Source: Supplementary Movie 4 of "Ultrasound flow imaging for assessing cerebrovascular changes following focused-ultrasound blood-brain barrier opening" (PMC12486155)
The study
The authors image blood flow with ultrasound in anaesthetised wild-type male C57BL/6 mice before and after microbubble-mediated focused ultrasound aimed at the left hippocampus and thalamus, through a cranial window or through intact skin and skull.

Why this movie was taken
It is a representative example of the data behind the flow images. Microbubbles injected into the tail vein are the contrast agent. A 15.6 MHz linear array, set over a coronal brain slice at bregma -2 mm, records plane waves compounded from 9 angles. Singular value decomposition (SVD) filtering is applied to remove tissue and breathing motion. Single greyscale panel; brighter means stronger remaining ultrasound signal. Axes are in mm (horizontal: lateral position, negative x is the left hemisphere in the paper; vertical: depth). Frames are 1 ms apart (1 kHz); the printed clock runs from 1 to 499 ms. Not stated: whether the skull was open or intact, and whether this is before or after focused ultrasound.

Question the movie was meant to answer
What signal is left in the brain slice after filtering, where is it, and how does it change from frame to frame?

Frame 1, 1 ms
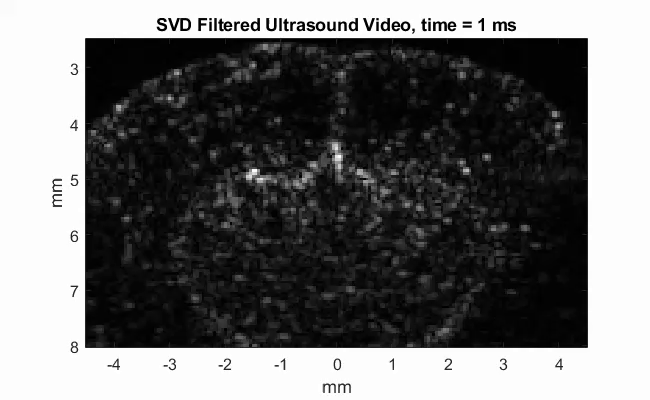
The system is the blood supply of an anaesthetised mouse brain, in a coronal slice crossing cortex, dorsal hippocampus and thalamus. Pial vessels over the cortex send penetrating branches inward, while midline and basal vessels feed and drain the deeper structures. Endothelial cells sealed by tight junctions form the blood-brain barrier. In other work, focused ultrasound makes circulating microbubbles oscillate and loosens that barrier, often with transient changes in vessel calibre and flow. This recording tests whether blood flow can be read out: microbubbles, a few micrometres wide, stay in the plasma and scatter strongly, and SVD filtering suppresses the slower, coherent tissue motion.

At this instant the vessels appear to carry bubbles throughout the slice, as scattered echoes rather than continuous channels. The strongest echoes form a short midline segment about 4.3–5 mm deep, with arms spreading to both sides, probably larger vessels near the hippocampus–thalamus border. Fainter echoes trace the interhemispheric midline and the brain surface, while medial cortex is nearly silent, through few bubbles, attenuation or filtering. Individual specks could be bubbles, overlapping echoes or noise. One frame cannot show flow direction or speed, nor can left-right differences be attributed to treatment.

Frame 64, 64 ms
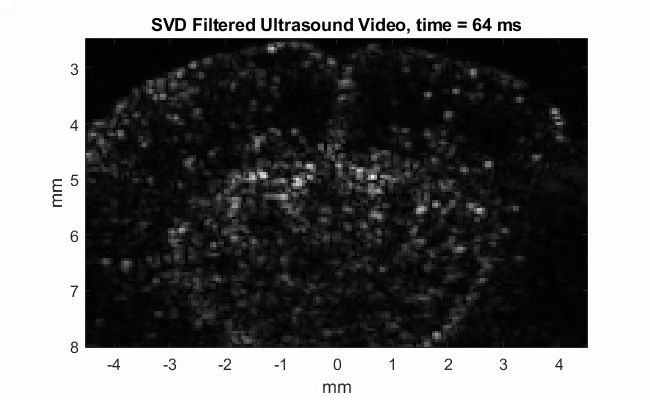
Blood carries microbubbles through a vascular layout that stays put. Over 63 ms the echoes reshuffle, yet the midline, the arms at the hippocampus–thalamus border and the brain surface keep reappearing, which favours bubbles replacing one another along fixed vessels over random noise. Some already show direction. In right cortex one compact echo climbs about 0.3 mm toward the surface, at 4–5 mm/s, probably a bubble in an ascending venule. In right thalamus faint echoes rise toward the border at roughly 13 mm/s, and along the right arm they move toward the midline at about 8 mm/s. That suggests drainage; in other work, thalamic blood leaves through the thalamostriate vein and great vein of Galen [PMC3907580].

The midline segment stays prominent until about 43 ms, then weakens as the arms remain strong. Probably fewer bubbles occupy it, or their echoes interfere; a pulse-related change is possible but untested. Medial cortex stays nearly silent despite strong echoes beneath it, which weakens simple attenuation as the explanation. Bubbles in capillaries would barely move and may be filtered out, so other isolated specks remain ambiguous. Echoes on the deep right edge tend to shift toward the brain base, weakly favouring a vessel over residual tissue motion. No vessel-calibre change is evident.

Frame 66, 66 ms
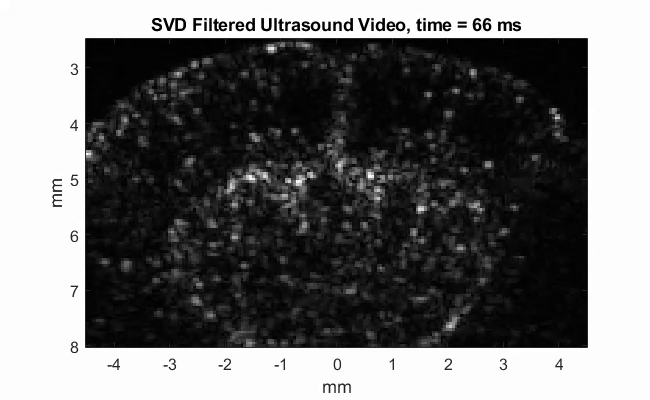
Over 2 ms the blood barely moves relative to the image grid, so most bubbles should stay in place. At 10 mm/s a bubble travels only 20 µm, well under one pixel. The bright echoes in the right arm and lateral to it, along with several isolated cortical specks, do hold their positions. Electronic noise would probably not repeat this way, so many of the specks called ambiguous earlier are likely slow or capillary bubbles, or residual tissue.

The fastest changes are in the vessels at the hippocampus–thalamus border. The left arm's echoes redistribute laterally and into a short descending branch, while the lower midline strengthens slightly. Along the deep right edge the brightest point shifts by about 0.4 mm, which would need roughly 200 mm/s, implausible for these vessels. More likely, several bubbles share each resolution cell and small displacements change how their echoes interfere. Flow is therefore probably brisk there, but this flicker gives no direction, and nothing suggests altered perfusion.

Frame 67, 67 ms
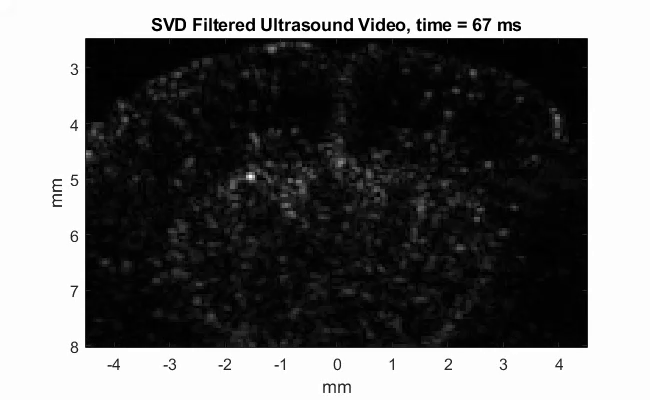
The vessels almost certainly carry the same blood as 1 ms earlier, even though echoes dim across both hemispheres, the midline and the brain surface at once. No heartbeat, constriction or loss of bubbles could empty cortex, hippocampus and thalamus together that fast. One echo in the left arm of the hippocampus–thalamus border, already bright, now dominates, and the brightest echo of every frame so far sits at nearly the same ceiling. The display is therefore rescaled to each frame's peak, and only relative brightness can be compared.

Against that dimming, isolated specks in right cortex and lateral to the right arm keep their places, as slow bubbles should over 1 ms; residual tissue remains possible for specks not yet seen to travel. The arms still change unevenly: the left arm's medial echoes rearrange around its descending branch, while the right arm and deep right edge lose their bright points. Bubbles in that left-arm spot probably added in phase as others cancelled. Perfusion and vessel calibre show no interpretable change.

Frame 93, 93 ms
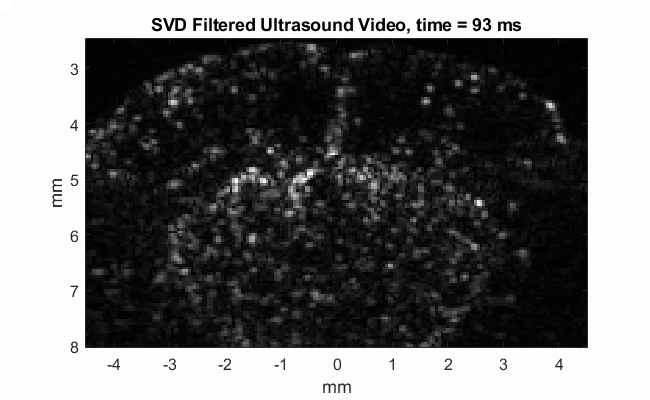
Bubble-laden blood keeps filling the same vessels, and one surface vessel now shows its direction. In the lateral right cortex, probably in a pial vessel, the bright echo climbs step by step along the brain surface toward the midline, about 0.25–0.3 mm in 26 ms. That is roughly 10 mm/s, plausible for a bubble or small cluster. Travel along the surface alone cannot say artery or vein, and it argues against residual tissue motion for this echo. Deeper in right cortex, two slower echoes go on rising toward the surface, by about 0.1 mm, as bubbles in ascending venules would.

At the left hippocampus–thalamus border, bubbles repeatedly light two curved paths, a lateral arch and a medial descending branch, clearest at 93 ms. Their return to the same courses supports separate fixed vessels, while the changing brightness probably reflects bubble occupancy and interference. A right-arm branch brightens early, then fades.

The general dimming reverses within about 4 ms, far too fast for reperfusion and consistent with display rescaling.

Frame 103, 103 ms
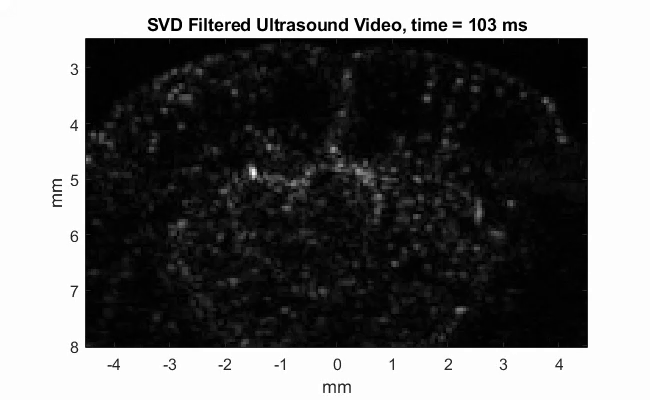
Bubble-carrying blood now outlines the hippocampus–thalamus border on both sides. From about 98 ms the right arm's medial part strengthens, and by 103 ms it curves outward and down from the midline, roughly mirroring the left arm's medial branch. This rough symmetry suggests paired vessels, probably sharing a midline trunk. The earlier movement along the right arm toward the midline makes that trunk more likely to collect blood than to supply it, although 10 ms is too short to test this here. The lower midline stays strong from 95 to 101 ms, then fades.

The right lateral pial echo advances about another 0.1 mm toward the midline, near 11 mm/s, while its deeper neighbour barely moves. That supports directed flow, although the step is small. In right cortex, a faint vertical row of echoes is probably a penetrating vessel, the same course along which a bubble has been rising.

Broad dimming at 103 ms again accompanies a single dominant left-arm echo, much weaker at 101 ms. Rescaling and bubble interference explain this better than any loss of perfusion.

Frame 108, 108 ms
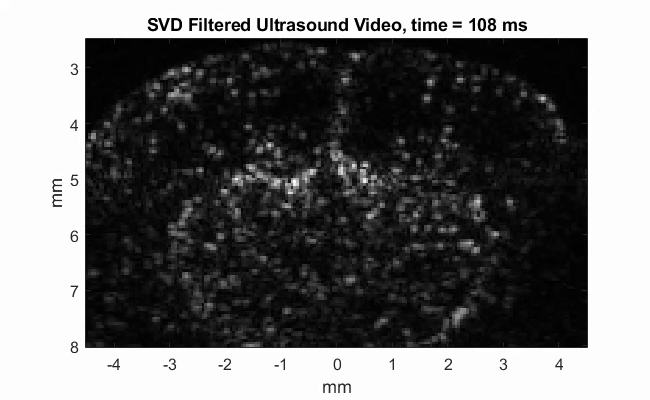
Blood keeps circulating through the same vessels at the hippocampus–thalamus border, and within 5 ms different stretches of them take turns dominating. The intense left-arm echo fades by 105 ms, while echoes elsewhere regain relative brightness. Even at 20 mm/s a bubble would have moved only about 40 µm, so interference among bubbles, with display rescaling, explains this better than a bubble leaving. The base of the midline vessel and the right arm dominate from 104 to 106 ms; the left arm's medial dip takes over by 107–108 ms. This order should not be read as a bolus, because the switch is too fast for blood to travel between them.

At 105–106 ms bubbles outline the left lateral arch almost continuously, supporting a fixed vessel there. The deep right edge strengthens into a short oblique segment by 107–108 ms, probably a basal or perithalamic vessel, although residual edge motion remains possible. Right cortical specks largely hold position, and the right pial echo moves too little to refine its speed. Nothing indicates altered perfusion.

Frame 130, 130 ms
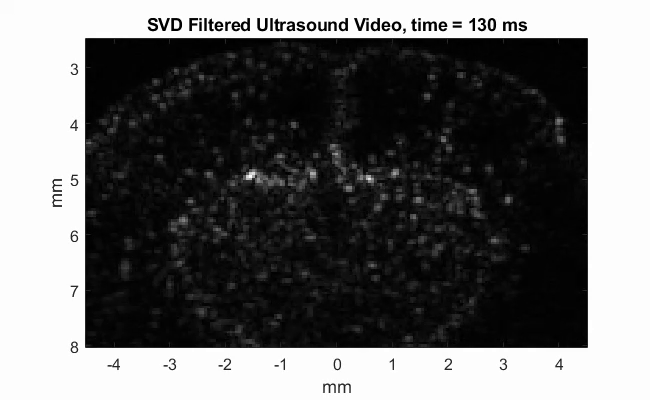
Bubble-laden blood continues through the same vessels at the hippocampus–thalamus border, and over 22 ms the strongest echo passes between them with no consistent order. The base of the midline vessel leads at 115 ms, the left arm's medial end at 119–123 ms, the right arm at 126 ms and the lateral left arch at 130 ms. A bolus would spread along one path, so bubble occupancy and interference explain this hopping better. Within single vessels there is direction: echoes in the right thalamic branch below the arm go on rising at about 13 mm/s. The right arm's descending branch reappears faintly near 123–126 ms, supporting a fixed vessel.

At the right lateral surface, the leading pial echo weakens but advances about another 0.2 mm toward the midline, near 10 mm/s, in line with its earlier speed. Its deeper neighbour outshines it without advancing, probably as new bubbles enter behind.

In right cortex two echoes rise about 0.1 mm, at 4–5 mm/s, as bubbles in ascending venules would. A speck lateral to the right arm barely moves, implying a very slow bubble or residual tissue. The dimming at 130 ms again fits rescaling, not lost perfusion.

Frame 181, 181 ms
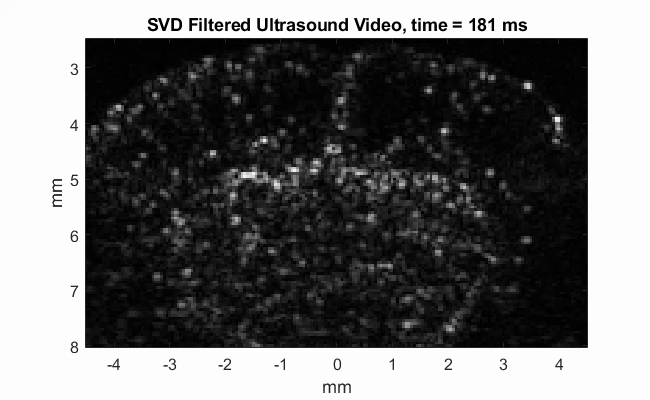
The blood keeps bubbles moving through the hippocampus–thalamus border vessels. The midline base stays strong from 147 to 173 ms, then weakens by 181 ms while both arms light along much of their length and the left lateral arch and right pial echo are brightest. Occupancy and interference explain this better than altered perfusion. Beneath the arms, echoes rise toward the border in thalamic vessels on both sides, at about 12 mm/s, so these branches probably drain into the arms.

In right cortex, two persistent echoes drift about 0.1 mm toward the surface over 51 ms, roughly 2–3 mm/s, while an older one nearer the surface rises faster, near 4 mm/s. A left cortical speck hardly moves, so whole-brain displacement is unlikely and bubbles draining up venules are likelier. The leading right pial echo advances only about 0.15 mm, near 3 mm/s, so it has slowed.

By 181 ms, thin continuous lines stand out in and beside the deep thalamic region, including the oblique right edge. They sharpen within 8 ms, too fast for filling, so bubbles coming into phase or residual tissue motion could reveal them. Echoes on the right edge still tend to shift toward the brain base, which favours a vessel there.

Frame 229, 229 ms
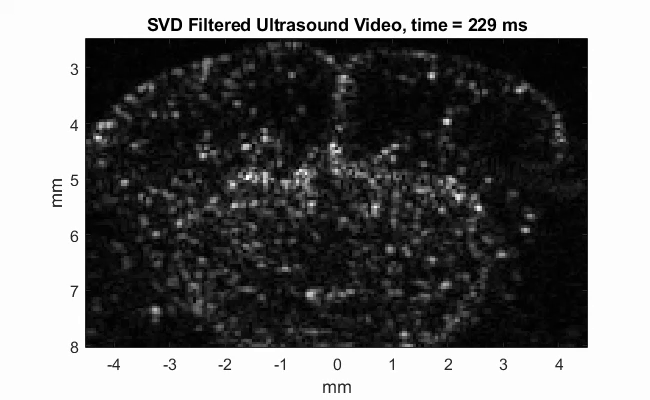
Blood draining upward is now well supported in both cortex and thalamus. In right cortex, two persistent echoes keep rising, by about 0.15 and 0.25 mm in 48 ms, or roughly 3 and 5 mm/s. Their unequal speeds argue against shared tissue motion, so bubbles in ascending venules are more likely than before. In the right thalamic branch echoes rise at about 11 mm/s, and along the right arm they move toward the midline at similar speed. The leading right pial echo gains only about 0.1 mm, but a bubble behind it covers 0.3 mm of the same vessel from 205 ms, near 13 mm/s, so the flow there has not stopped.

The midline base recovers within 8 ms of weakening, dips again near 205 ms while the upper interhemispheric vessel dominates, then returns. That is probably changing bubble occupancy and interference within continuous flow. On the right, a short oblique branch above the border recurs, probably a fixed hippocampal vessel.

In the deep thalamic region, the line near 6.5 mm vanishes by 189 ms, and another appears near 7.1 mm from about 213 ms. Without visible travel between them, this is not evidence of flow; residual boundary motion remains plausible.

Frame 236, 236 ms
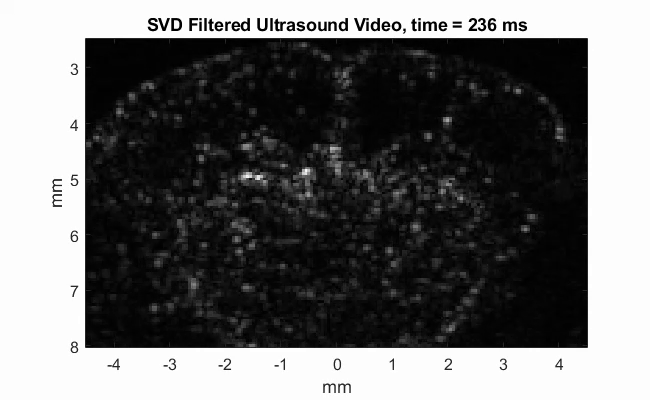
Blood flow continues without a detectable change over these 7 ms; what changes is how bubble echoes combine within fixed vessels. At the left hippocampus–thalamus border, echoes spread along the arm at 229–231 ms give way to a concentrated patch in the lateral arch from about 234 ms, joined by the medial end at 236 ms. The midline base stays strong until 234 ms, then weakens. The right oblique branch fades earlier, though traces keep its course.

The slow right cortical echoes hold position, as expected: at 3–5 mm/s they would move only 20–35 µm. The brighter one dims with the rest of the slice, again fitting display rescaling.

The deep thalamic line near 7.1 mm fades in place, even relative to that cortical echo. Even at 20 mm/s, bubbles would travel only 0.14 mm, too little to empty a line roughly 0.8 mm long. Interference or residual boundary motion is therefore likelier than washout. The oblique right edge again stands out as a thin line, leaving the same ambiguity.

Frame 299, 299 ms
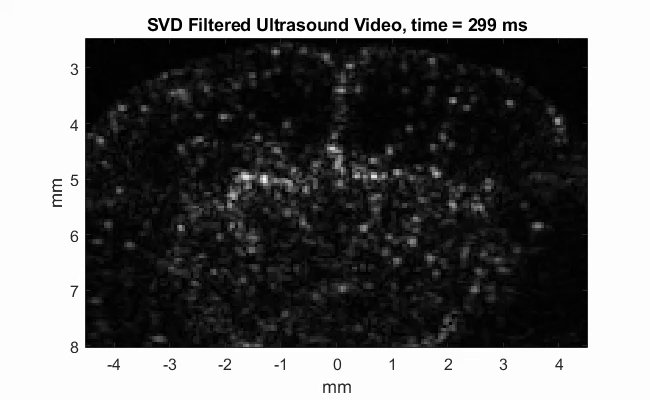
Blood drainage toward the brain surface now has its clearest support in cortex. The brighter slow echo in right cortex rises about 0.35 mm in 63 ms, stepping steadily at nearly every time point. That is 5–6 mm/s, a little faster than before. It is probably one bubble in an ascending venule, though the vessel type is inferred from direction alone. Lateral to the right arm, an echo drifts about 0.15 mm outward and deeper, which argues against shared tissue motion.

Below the border, bubbles climb in the left and right thalamic branches at about 9–12 mm/s. In left thalamus one moves outward about 0.5 mm toward the foot of its branch, near 10 mm/s. Along both arms echoes move toward the midline at about 7–16 mm/s, and at the midline base they creep upward. This convergence fits a deep vein collecting from both sides.

Which arm is brightest still changes without a consistent sequence, and by 299 ms both outline the border. A faint right descending curve at 278 ms again suggests a fixed branch, and echoes on it rise toward the arm. Dimming around 289 ms, when the midline echo dominates, reverses within 10 ms, fitting rescaling rather than lost perfusion.

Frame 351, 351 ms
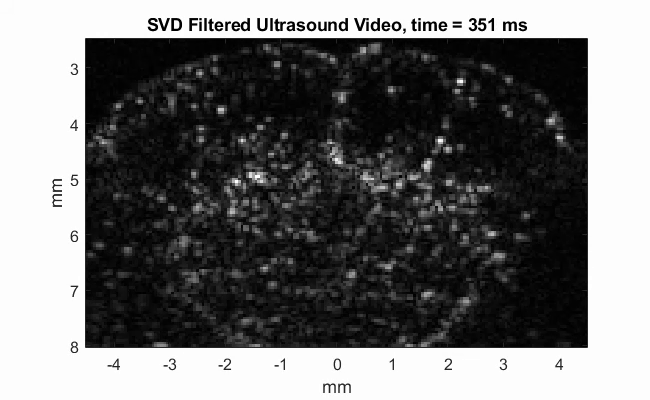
Drainage toward the brain surface continues in right cortex: the bright slow echo rises another 0.3 mm or so in 52 ms, still about 6 mm/s, and it now nears the pial surface. That persistence strengthens the single-bubble, ascending-venule reading. Lateral to it, a fainter echo shifts about 0.1 mm deeper. If real, it could be a bubble in a descending arteriole, and it again argues against shared tissue motion.

The brightest point of the midline base lies deeper from 312 to 316 ms, then slides up about 0.2 mm by 324 ms in small steps, near 20 mm/s. It is probably a bubble cluster rising in the trunk, as blood in both arms and their thalamic branches continues toward it.

By 342–351 ms, bubbles mark the right arm's sagging medial curve and an oblique course from it toward cortex, supporting fixed connected or overlapping vessels. Dimming at 316–325 ms reverses too quickly for reperfusion.

At 351 ms the deep edges on both sides and parts of the brain surface stand out together, which alone could be residual motion. Echoes along both deep edges, however, shift toward the brain base at roughly 8–12 mm/s, so perithalamic vessels are likelier.

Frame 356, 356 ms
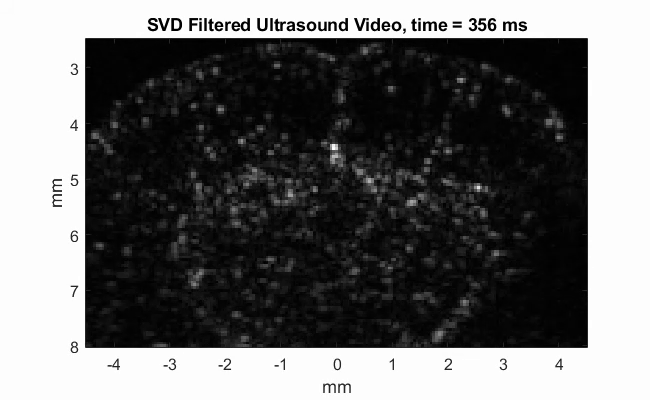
Blood keeps flowing through the same vessels at the hippocampus–thalamus border, and bubble interference again changes which stretches show. The left arm is strong to 353 ms, then fades by 355–356 ms even relative to the midline base. On the right, echoes spread along the medial arm give way to a narrow oblique segment running outward and deeper from near the midline base. At 20 mm/s bubbles would travel only 0.1 mm in this time, too little to fill a segment about 0.5 mm long, so it probably reveals an existing branch joining or passing near the midline vessel.

The oblique row toward right cortex keeps its positions while dimming, supporting a fixed vessel with slower bubbles. The ascending-venule echo also holds still, as expected at 6 mm/s (about 30 µm).

The deep right edge brightens near its base by 353 ms and outlasts the fainter left edge. This uneven behaviour, with the earlier base-directed travel of echoes along both edges, fits bubbles in perithalamic vessels better than shared pulse or breathing motion. Frame-wide dimming again fits rescaling rather than altered perfusion.

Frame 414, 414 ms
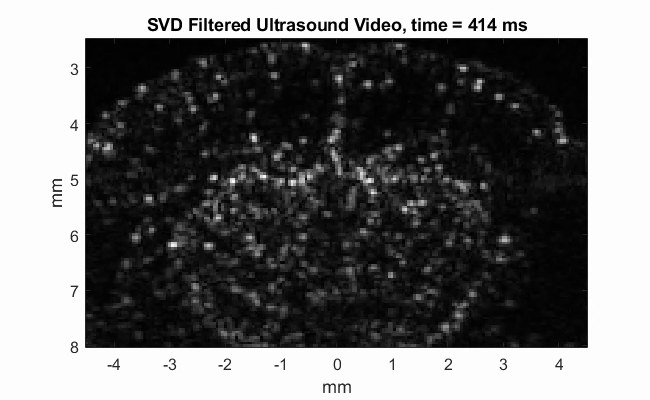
Bubble-carrying blood traces the left hippocampus–thalamus border more completely than in most earlier moments. From 375 ms the lateral arch and medial dip form one scalloped course, which nearly reaches the midline base by 404–414 ms, so the two paths described earlier are probably continuous or closely overlapping vessels. Echoes along both arms still move toward the midline. The midline base dominates until about 410 ms, then thins into a narrow line by 414 ms as echoes elsewhere gain relative brightness, again fitting interference and rescaling. The right oblique segment beside it returns on the same course, strengthening the fixed-branch reading.

The probable ascending-venule echo rises only about 0.2 mm in 58 ms and has nearly stopped by 404–414 ms, about 0.2 mm below the brain surface. The bubble is slowing or turning out of the slice plane, as it might where a venule meets a pial vein. Another right cortical echo, 0.3 mm more lateral, rises about 0.2 mm along its own course.

A faint paramedian streak in right thalamus recurs at 366 and 404 ms, possibly a thalamic vessel. Both deep edges reappear by 414 ms, and echoes on them again shift toward the brain base, favouring vessels.

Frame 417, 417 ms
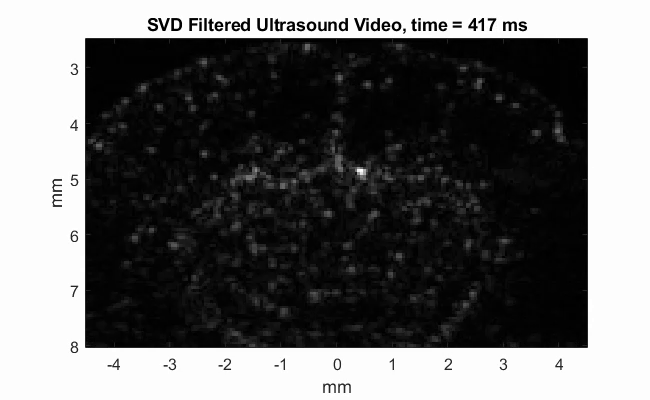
Blood flow is probably unchanged over these 3 ms; what shifts is how crowded bubbles combine their echoes. The oblique branch beside the midline base, lit along about 0.5 mm at 414 ms, is dominated by its upper medial end from 416 ms. At 20 mm/s blood moves only 60 µm, so neither washout nor a travelling bubble explains this. Bubbles there probably came into phase, and rescaling dims the rest of the slice, while the left arm's scalloped course stays recognisable.

In right thalamus, the paramedian streak persists. Lateral to and below it, a row of echoes running deeper and toward the midline emerges by 415–416 ms and remains faintly at 417 ms. It lies on the course of the right descending branch seen at 103 and 278 ms, so it is probably that same vessel showing again rather than a chance alignment.

The deep line near 7.1 mm sharpens within 1 ms at its earlier depth, far too fast for filling. Its recurrence implies a fixed structure, but not whether it is a vessel or a moving tissue boundary. Right cortical and lateral pial echoes hold position, as slow bubbles should.

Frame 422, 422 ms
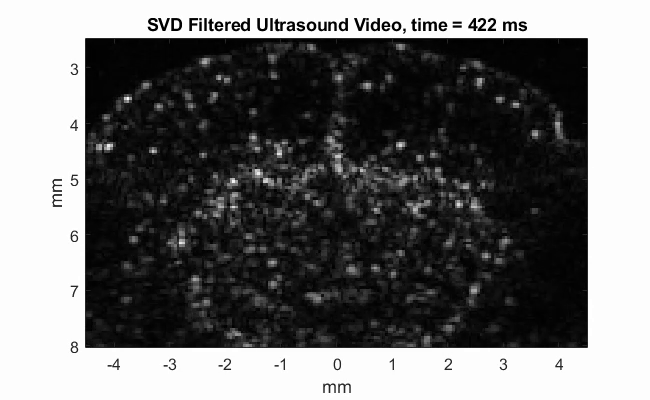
Bubble-laden blood probably flows unchanged over these 5 ms, but the fading of one dominant echo lets the wider vascular layout show. The bright medial end of the right oblique branch stays almost fixed until 421 ms, then drops out by 422 ms. As blood would move only about 0.1 mm even at 20 mm/s, loss of in-phase addition is likelier than a bubble leaving, though a bubble slipping out of the slice plane is possible. The slice brightens as that echo weakens, again supporting rescaling.

With the field more even, the hippocampus–thalamus border vessels appear to continue outward and deeper around both sides of the thalamus, probably as overlapping or connected vessels.

In right thalamus, the upper part of the descending branch peaks at 418–419 ms, then fades while surrounding echoes brighten, so interference affects it too; the paramedian streak beside it persists. The deep line near 7.1 mm extends across the midline by 419–421 ms, then becomes patchier. It spreads too fast for filling, so vessel and tissue boundary remain unresolved. The ascending-venule echo, which had nearly stopped below the surface, fades by 422 ms, probably as the bubble leaves the plane, while its lateral neighbour remains.

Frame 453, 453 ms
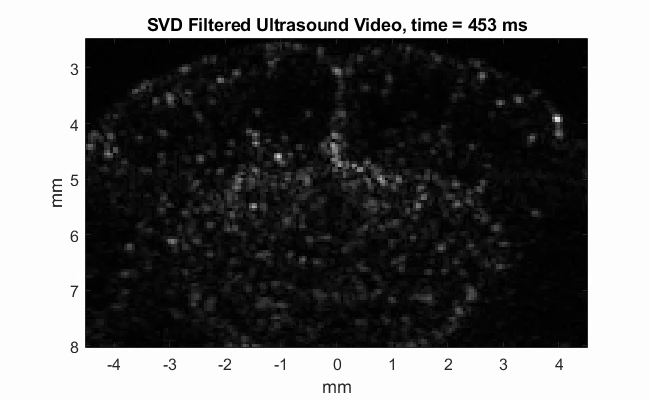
Bubble-carrying blood marks a branch below the right hippocampus–thalamus border, about 0.7 mm lateral to the midline. It shows between 432 and 443 ms, reaching about 5.6 mm deep, then fades by 448 ms. Its course holds without a visibly advancing front, so this is probably a fixed branch with changing bubble occupancy and interference, not one that fills and empties. It roughly matches the medial dip on the left, supporting paired vessels.

The oblique vessel beside the midline base remains recognisable, and echoes along it tend to move toward the midline at about 20 mm/s. Its brightest point shifts outward about 0.4 mm from 448 to 453 ms, against that movement and requiring some 80 mm/s, so this is probably bubbles coming into phase, not one bubble travelling.

In right cortex, the bubble that reached the surface is gone; the echo still rising, by about 0.1 mm at 3–4 mm/s, is its neighbour some 0.3 mm more lateral, probably in a second ascending venule. The right lateral pial echo also advances about 0.1 mm, near 5 mm/s, and dominates by 453 ms; the accompanying dimming again fits rescaling, not lost perfusion.

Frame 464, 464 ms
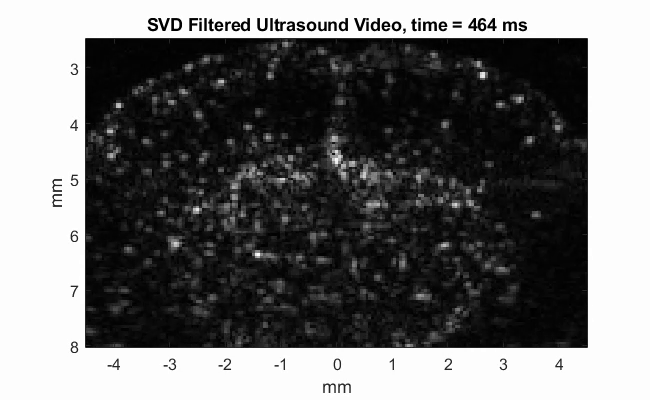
Bubble-carrying blood probably flows unchanged, while loss of one dominant surface echo lets the deeper vessels stand out. The right lateral pial bubble dims after 455 ms but keeps advancing toward the midline, about 0.1 mm in 11 ms, near 11 mm/s. A deeper echo persists behind it, so the brightest point seems to slip back without reversed flow. As it dims, echoes elsewhere brighten, again fitting rescaling.

At the hippocampus–thalamus border, the left arm regains its scalloped course from 459 ms, with a faint row running outward and deeper from the lateral arch at 459–462 ms, supporting a vessel skirting the thalamus. On the right, echoes cluster below the medial arm to about 5.5 mm, near the branch seen at 432–443 ms, modestly supporting a fixed branch.

In left thalamus, a flat row near 6.4 mm emerges by 457–459 ms. Its brightest echo slides outward about 0.1 mm in 8 ms, near 14 mm/s, toward the foot of the rising left thalamic branch, retracing the outward course seen before 299 ms. It is therefore probably a thalamic tributary carrying a bubble, not residual motion. A flat streak lateral to the right arm, in quiet territory, stays unexplained. The rising right cortical echo holds position, as expected over 11 ms.

